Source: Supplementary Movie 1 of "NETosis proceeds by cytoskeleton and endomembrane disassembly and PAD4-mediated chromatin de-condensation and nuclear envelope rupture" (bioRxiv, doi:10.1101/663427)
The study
Neutrophils are white blood cells that can release their DNA as extracellular traps (NETosis). The authors film living mouse and human neutrophils and a human neutrophil-like cell line after a stimulus, to describe what happens in the cell, and test the role of the enzyme PAD4.

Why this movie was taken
It is part of the basic description, before any perturbation. Columns, left to right: human blood neutrophil (Hm PMN), differentiated HL-60 cell (dHL60), and two mouse blood neutrophils (Ms PMN). The first three receive 4 µM ionomycin (a calcium ionophore), the fourth 25 µg/mL LPS; the label appears when the stimulus is added. Top row: focus at the coverslip surface (Z = 0 µm); bottom row: 3 µm above. Grey is DIC; red is SiR-DNA, a live DNA stain (spinning-disk confocal). Frames are 2 min apart for PMN, 1 min for dHL60. Clocks are relative to a reference event chosen by the authors in each cell, not to stimulus addition: -8 to 232 min for PMN, -4 to 116 min for dHL60. Scale bar 5 µm.

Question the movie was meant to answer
How do cell shape, the cell surface and the DNA change over time after stimulation, and how do the cell types and stimuli compare?

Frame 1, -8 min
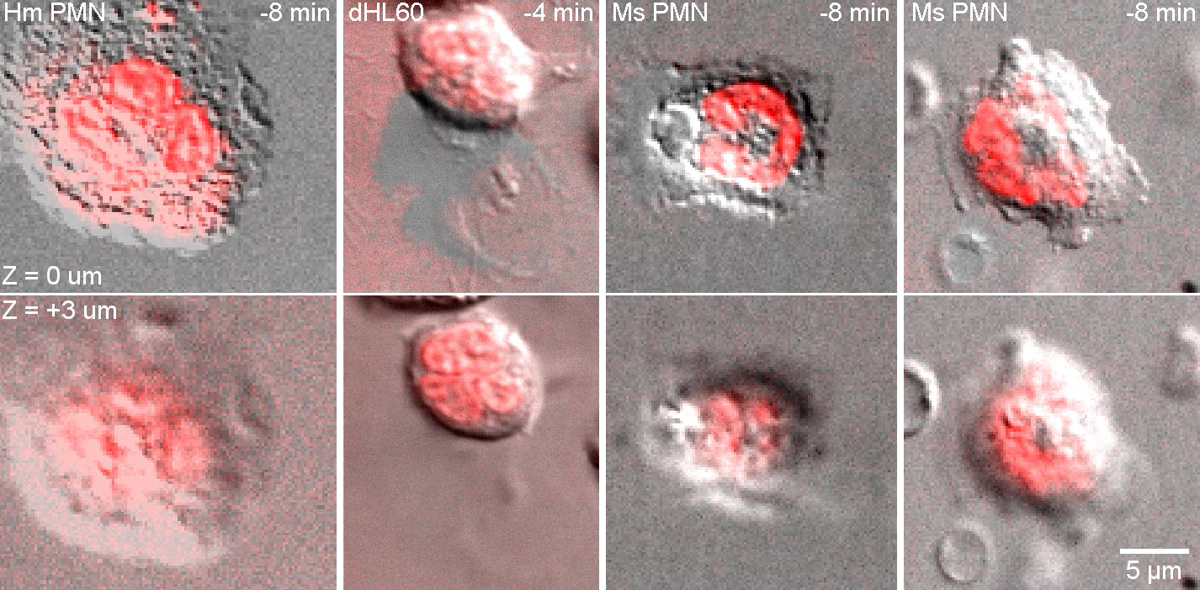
These neutrophils are short-lived killers that crawl on an actin-rich cortex, carry granules of proteases and antimicrobial proteins, and pack their DNA into a lobed, flexible nucleus. In NETosis, that DNA is turned into an extracellular trap. From other work, raised calcium can activate PAD4, which citrullinates histones and loosens chromatin. The DNA must still get past the nuclear envelope, the cytoskeleton and the plasma membrane. Ionomycin drives calcium in directly, whereas LPS acts through receptor signalling (TLR4), so the movie tests whether both routes lead to the same sequence. SiR-DNA enters living cells, so it reports where DNA is and how compact it is, not whether the membrane has broken.

No stimulus label is showing, so this is probably the baseline. All four cells keep their DNA inside the cell, in nuclei with distinct lobes. The dHL60 nucleus is clearly partitioned at +3 µm, and the ionomycin-column mouse nucleus curves into the ring typical of mouse neutrophils. The blood neutrophils adhere, with rough, ruffled surfaces at the coverslip suggesting an active cortex. The dHL60 cell is rounder; the flat area beside it that excludes background dye is probably a thin adherent sheet, though which cell owns it is unclear.

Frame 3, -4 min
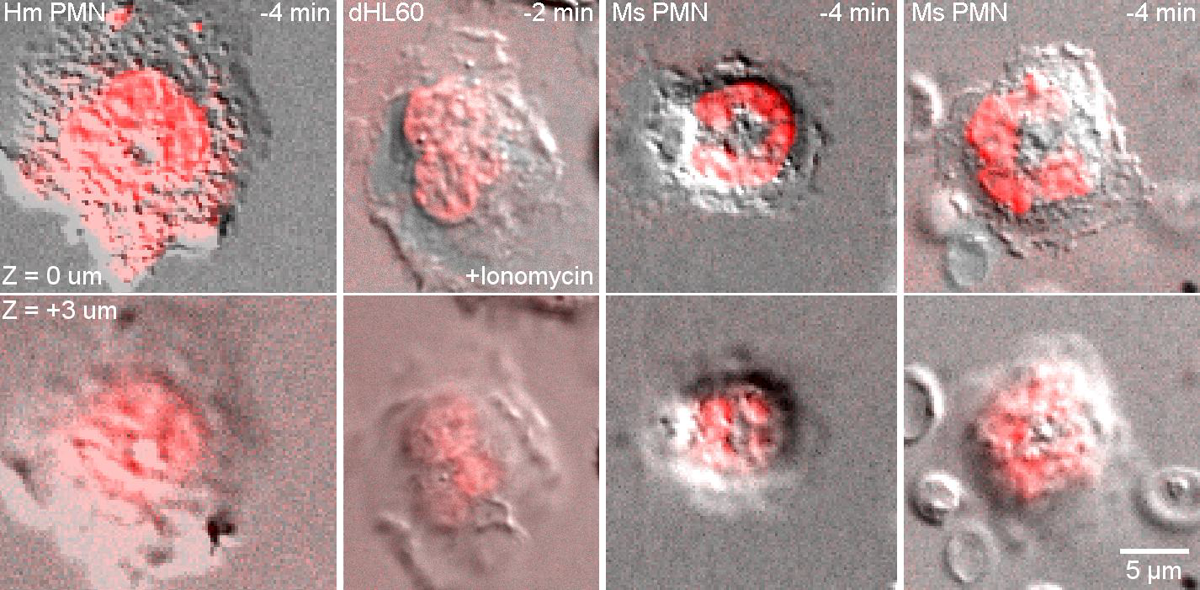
The dHL60 cell has just met ionomycin and has flattened onto the coverslip within about a minute. At -3 min it was still tall and rounded, with a small ruffled protrusion on one side; at -2 min, as the label appears, it is broad and thin with ruffled edges. Its nucleus now lies mostly in the coverslip plane and is fainter at +3 µm, yet stays lobed and sharply bounded, so its chromatin is not visibly decondensing. The calcium rise probably drives adhesion and actin-based spreading, but the cell was already moving and protruding beforehand, so some of this may be ordinary crawling. Its footprint now overlaps the dye-excluding area, fitting a thin sheet of this cell without proving it.

The three blood neutrophils, still unlabelled, keep remodelling: the human cell reshapes its margin, the LPS-column mouse cell extends a ruffled skirt, and nuclear lobes rearrange. Such lobe movement is therefore baseline nuclear flexibility and cannot by itself mark NETosis.

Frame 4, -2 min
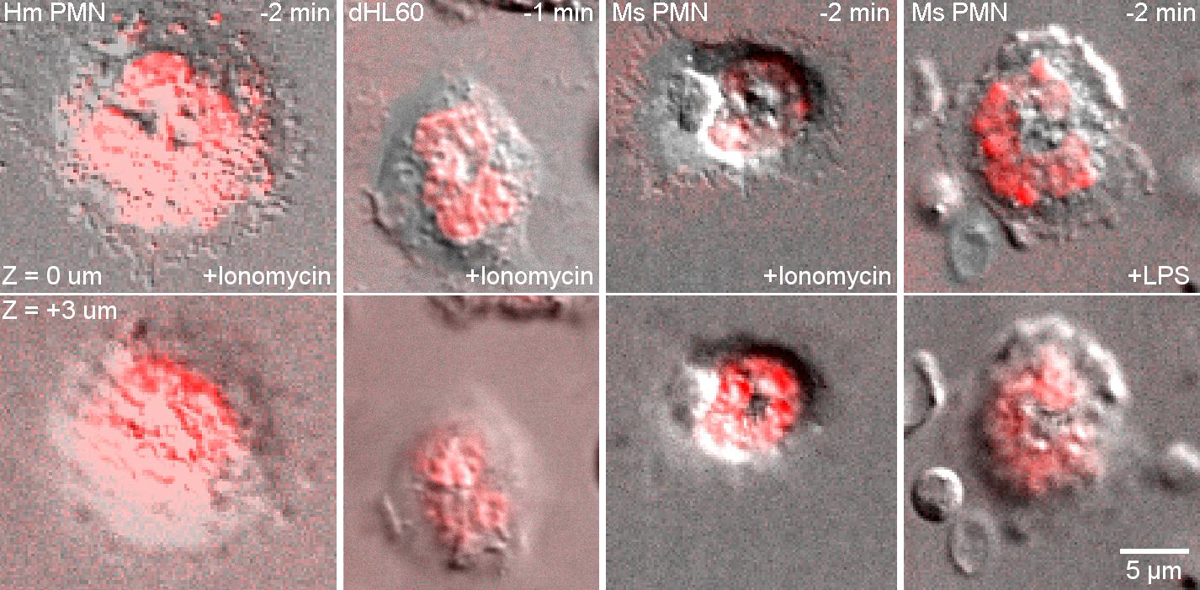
All four cells have now met their stimulus, and the first response is in the cell edge rather than the DNA. The ionomycin-treated mouse neutrophil replaces its rough, ruffled skirt with a thin, smooth sheet bordered by fine fibres. Its footprint grows by only about a tenth, so this is mainly a remodelled edge rather than strong spreading. Its nuclear ring dims at the surface and sharpens at +3 µm, so the nucleus has probably risen as the cell body rounds, although a refocus while the stimulus was added could contribute. The human neutrophil trades its irregular, polarised outline for a rounder one with a ragged fringe on all sides, as if calcium entering everywhere has overridden its front-rear polarity; the fringe could be protrusion or retraction fibres. The LPS cell has drawn in part of its skirt and raised thick ruffles visible at +3 µm, but it ruffled before LPS too.

The dHL60 cell has already pulled back to a smaller footprint, so the flattening noted earlier was transient, which fits ordinary crawling or a brief calcium-driven contraction. Lobes or rings persist in the dHL60 and mouse nuclei. Overlap with bright DIC makes the human DNA too unclear to call decondensed.

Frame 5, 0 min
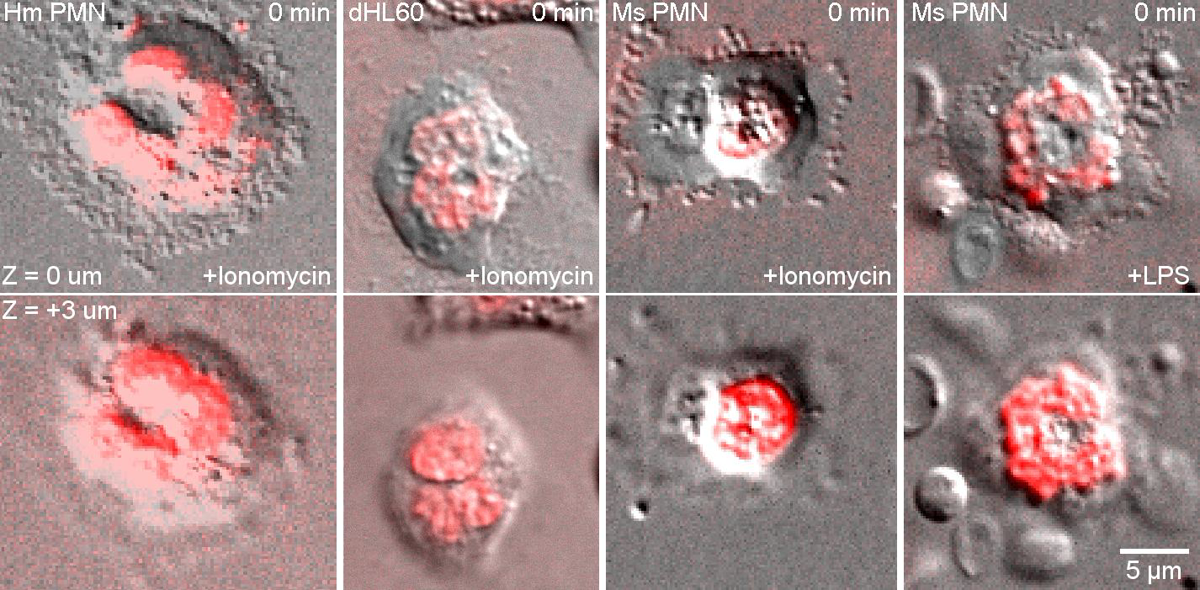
All four neutrophils now appear to be shedding small plasma-membrane vesicles, probably the event the authors set as time zero. Separate beads ring the human cell and stud the rim of the ionomycin-treated mouse cell's thin sheet. The LPS cell leaves a cluster along one flank as its tall ruffles collapse, while the dHL60 margin shows only fine grains. The human cell's fringe at -2 min, which I read as protrusion or retraction fibres, was more likely early vesiculation.

The beads lack clear SiR-DNA signal, so they are not extruded chromatin. Calcium probably loosens membrane from cortical actin, through calpain cutting linkers and scramblases disturbing lipid asymmetry; LPS may reach the same step through its own signalling.

The nuclei stay structured: two cleft lobes in dHL60, rings in both mouse cells, and now a curved human nucleus around a gap. Surface remodelling therefore precedes visible DNA decondensation. The LPS nucleus sharpens at +3 µm, probably lifted as the cell body contracts.

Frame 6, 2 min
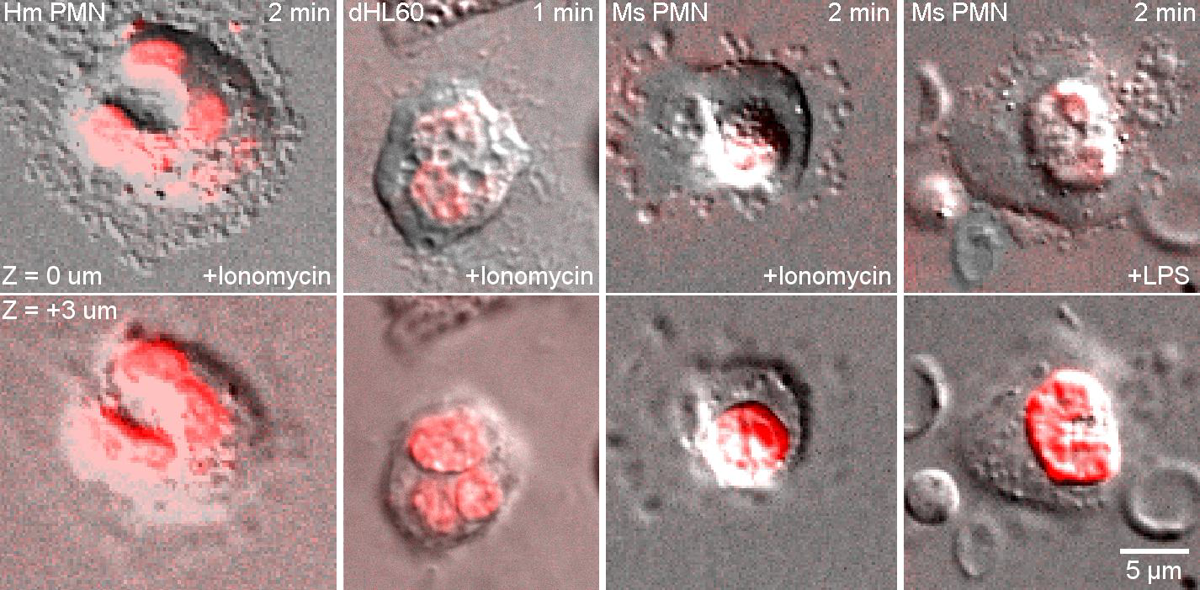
The neutrophils are losing their rough, actin-supported surface and becoming smooth, while their DNA stays confined. In the ionomycin-treated mouse cell, a crisp, rounded margin now lies inside the ring of beads, leaving them beyond the cell edge, which supports shed vesicles rather than protrusions. The LPS cell has smoothed from a ragged outline into a broad, low cell body, with its vesicle cluster still alongside. Cortical actin is probably disassembling, so the membrane takes a simpler shape, though actin is unlabelled here.

The nuclei are changing shape too. The dHL60 nucleus, cleft and grainy a minute ago, shows three smooth, rounded lobes at +3 µm; human lobes look rounder and clearer. The LPS nucleus has contracted from a knobbly ring to a compact oval with its central gap nearly closed. Weaker cytoskeletal pull could let nuclei round up, although rotation or a focus shift could contribute. Sharp DNA boundaries argue against chromatin release so far, and overt decondensation is not evident.

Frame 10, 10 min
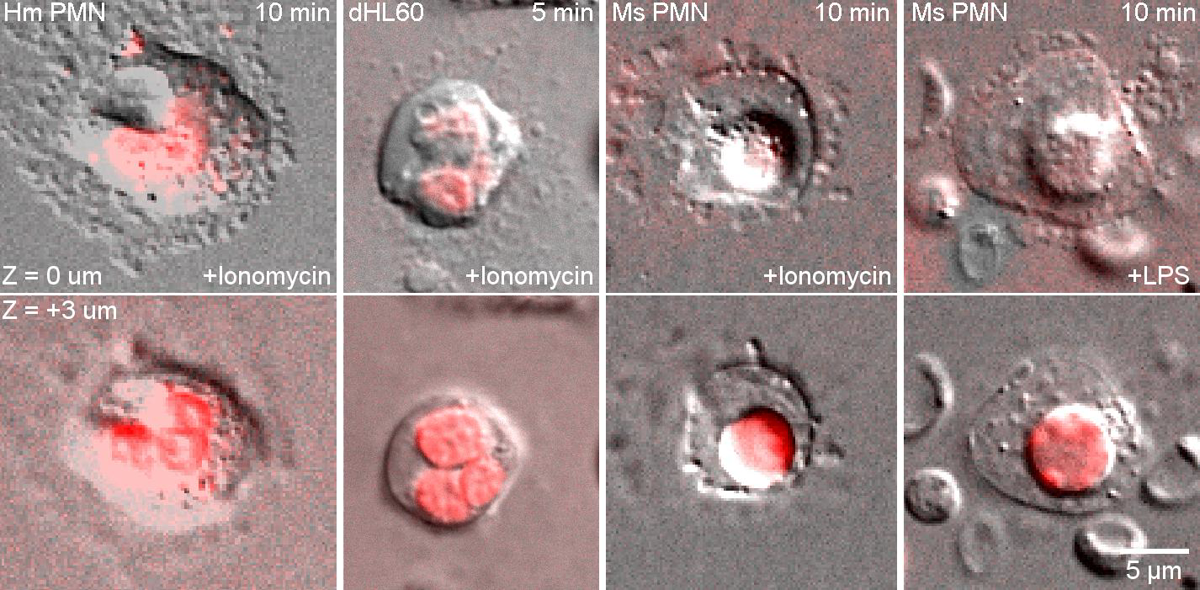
The nuclei are giving up their lobed architecture and rounding, at different rates. The LPS-treated cell's nucleus goes from a knobbly oval to a smooth sphere by about 6 min, then holds that shape. The ionomycin-treated mouse nucleus rounds on a similar schedule, so both stimuli reach this step. In the human neutrophil the upper lobe is drawn into the main mass by 10 min. The dHL60 nucleus, only 4 min further on, keeps three lobes.

The rounded LPS nucleus is also more evenly stained, suggesting that condensed chromatin is starting to disperse inside a still-sharp boundary. Its outline is no larger than before, so nuclear swelling is not shown. Loss of cytoskeletal restraint and softening of chromatin or lamina could both drive rounding; PAD4 activity is not visible here.

The cell bodies keep smoothing: the mouse margins are now crisp at +3 µm, and the dHL60 surface loses its coarse grain between 4 and 5 min. Shed vesicles mostly stay put, so the main burst of shedding has probably passed.

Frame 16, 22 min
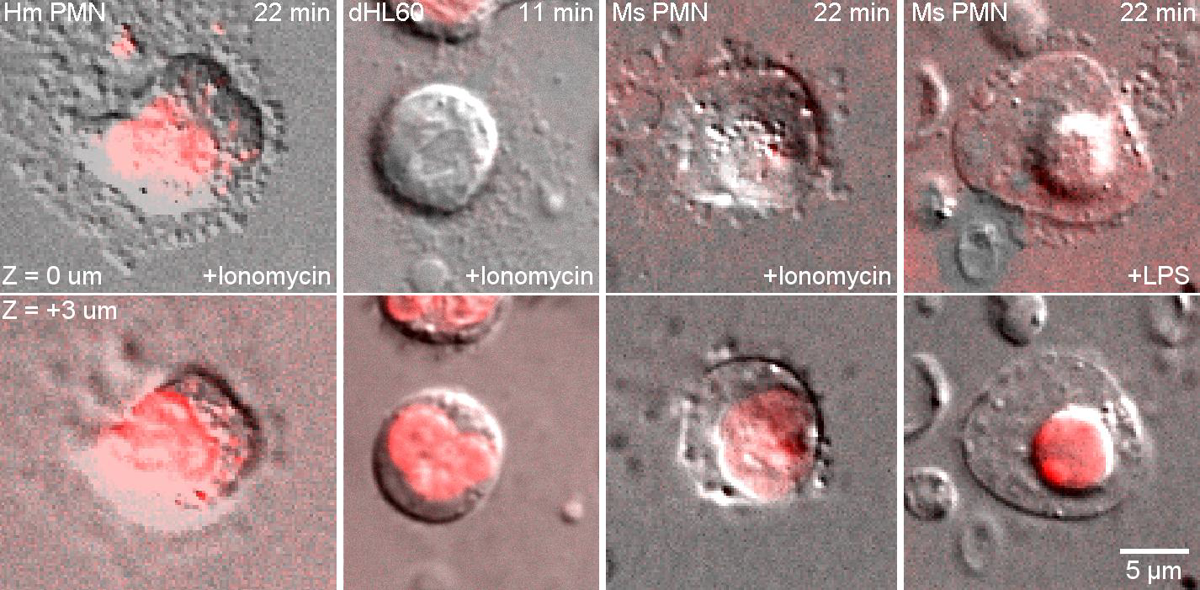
The ionomycin-treated mouse neutrophil has begun overt DNA decondensation, and it does so abruptly. Its nucleus stays a compact, highly refractile sphere until 18 min. By 20 min its SiR-DNA has spread over a visibly larger area, paler and mottled, and the sharp DIC relief of the nucleus has collapsed. Loosened chromatin swelling against a weakened lamina would explain this, and such speed suggests a mechanical threshold, perhaps envelope rupture, though the envelope is unlabelled. The DNA still lies within the cell margin, so this is not yet extracellular release.

The LPS nucleus remains a compact, evenly stained sphere, so rounding need not lead immediately to expansion; with one cell each, this delay cannot be pinned on the stimulus.

The dHL60 lobes merge gradually into one scalloped mass while the cell becomes a smooth sphere and its DNA leaves the coverslip plane. In the human neutrophil, the gap beside the DNA fills by about 18 min, then the cell body draws into a rounder shape, leaving its shed vesicles behind.

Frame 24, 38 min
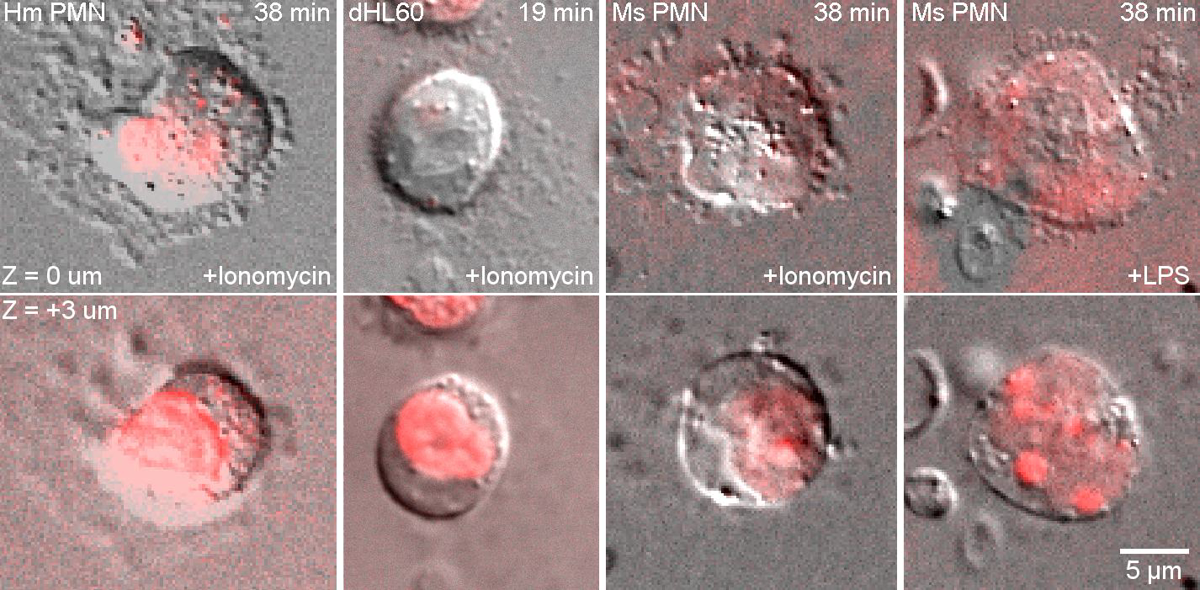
The LPS-treated neutrophil's nucleus has now failed too, and its DNA floods the cell body. It stays a compact, refractile sphere through 34 min; by 36 min the sphere is gone, SiR-DNA covers about three times the area, and it fills most of the cell and reaches the coverslip plane. A jump within 2 min fits sudden envelope rupture, with chromatin already loosened and expanding into the cytoplasm, though the envelope is unlabelled. The DNA still stops at the cell margin, so the plasma membrane is probably still holding it in. Both stimuli thus reach abrupt expansion.

Several bright foci persist within the haze, probably mouse chromocentres: clustered AT-rich satellite heterochromatin that resists unpacking and binds this Hoechst-based dye strongly. The ionomycin-treated mouse cell shows a similar brighter patch, and its DNA spreads little further as its outline rounds.

The dHL60 nucleus smooths from scalloped to nearly round against one side of the cell, still sharply bounded. The human cell changes little, so rounding and rupture are separate steps.

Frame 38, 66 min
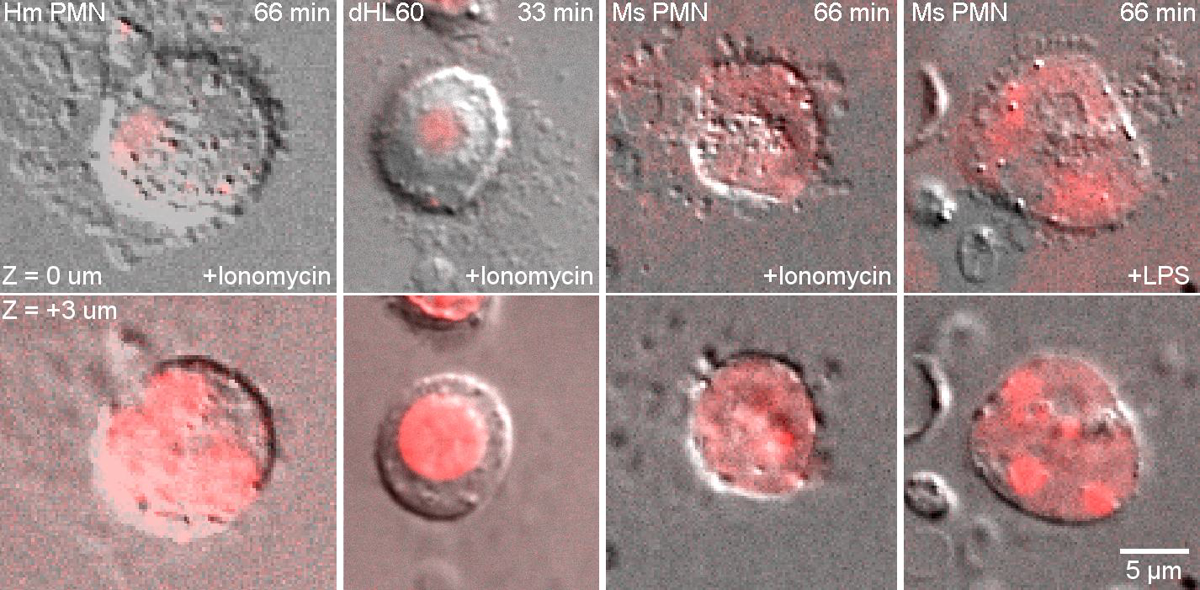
The human neutrophil's DNA is now expanding, and the ionomycin-treated mouse cell takes a second abrupt step. Until 56 min the human DNA is a bounded mass with a dense rim, probably peripheral heterochromatin. By 60 min that rim is gone, and DNA then spreads gradually across most of the cell at +3 µm as the notch in its margin fills out and the cell rounds. Loss of the nuclear boundary fits chromatin pushing through a failed envelope, though bright DIC overlap limits certainty.

In the ionomycin-treated mouse cell, DNA stays on one side through 56 min. By 58 min it fills most of the cell body, which starts to narrow, and a small SiR-DNA bud already projects past the rim at one point and stays there. The plasma membrane has probably opened: cytoplasmic volume leaves through the leak while swollen chromatin pokes out at a local breach, although no large cloud has formed.

The dHL60 nucleus completes its rounding into a smooth, compact sphere without rupturing. The LPS cell changes little: its membrane apparently confines dispersed DNA for at least 30 min, and its chromocentre-like foci persist.

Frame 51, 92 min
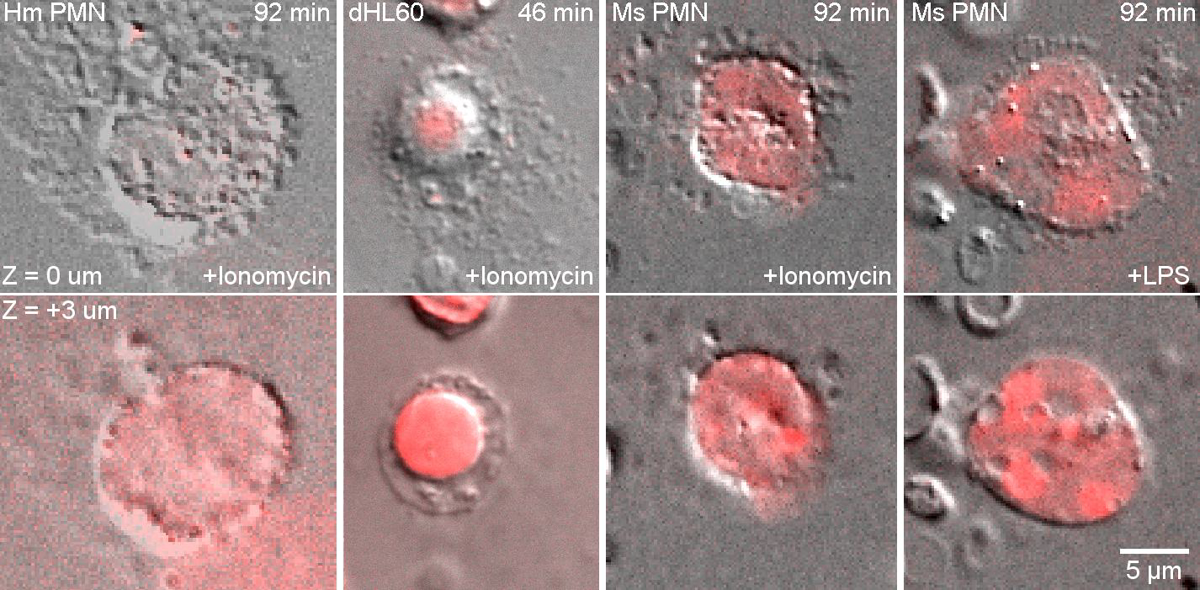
The human neutrophil has now released DNA, completing the step from swollen chromatin to extracellular trap. Its DNA filled the remaining clear cytoplasm and evened out by about 84 min. Between 88 and 90 min, SiR-DNA suddenly appears as a diffuse cloud reaching at least 6 µm beyond one margin while the cell body dims, as expected if chromatin escapes through a local plasma-membrane breach rather than whole-cell disintegration.

The ionomycin-treated mouse cell leaks more slowly: the bud that was already outside its rim lengthens, from about 70 min, into a fuzzy plume without a crisp cell edge. Chromatin swelling probably pushes it through the same weak spot.

The dHL60 cell changes abruptly between 40 and 42 min, mostly in the first minute: the cell body loses DIC relief while its spherical nucleus stays intact and stains slightly brighter. The shed vesicles beside it stay sharp, so a focus shift is unlikely. Cytoplasmic leakage through a permeable membrane, with easier dye entry, would fit, so membrane integrity can apparently fail before the nucleus opens.

The LPS cell still confines its DNA.

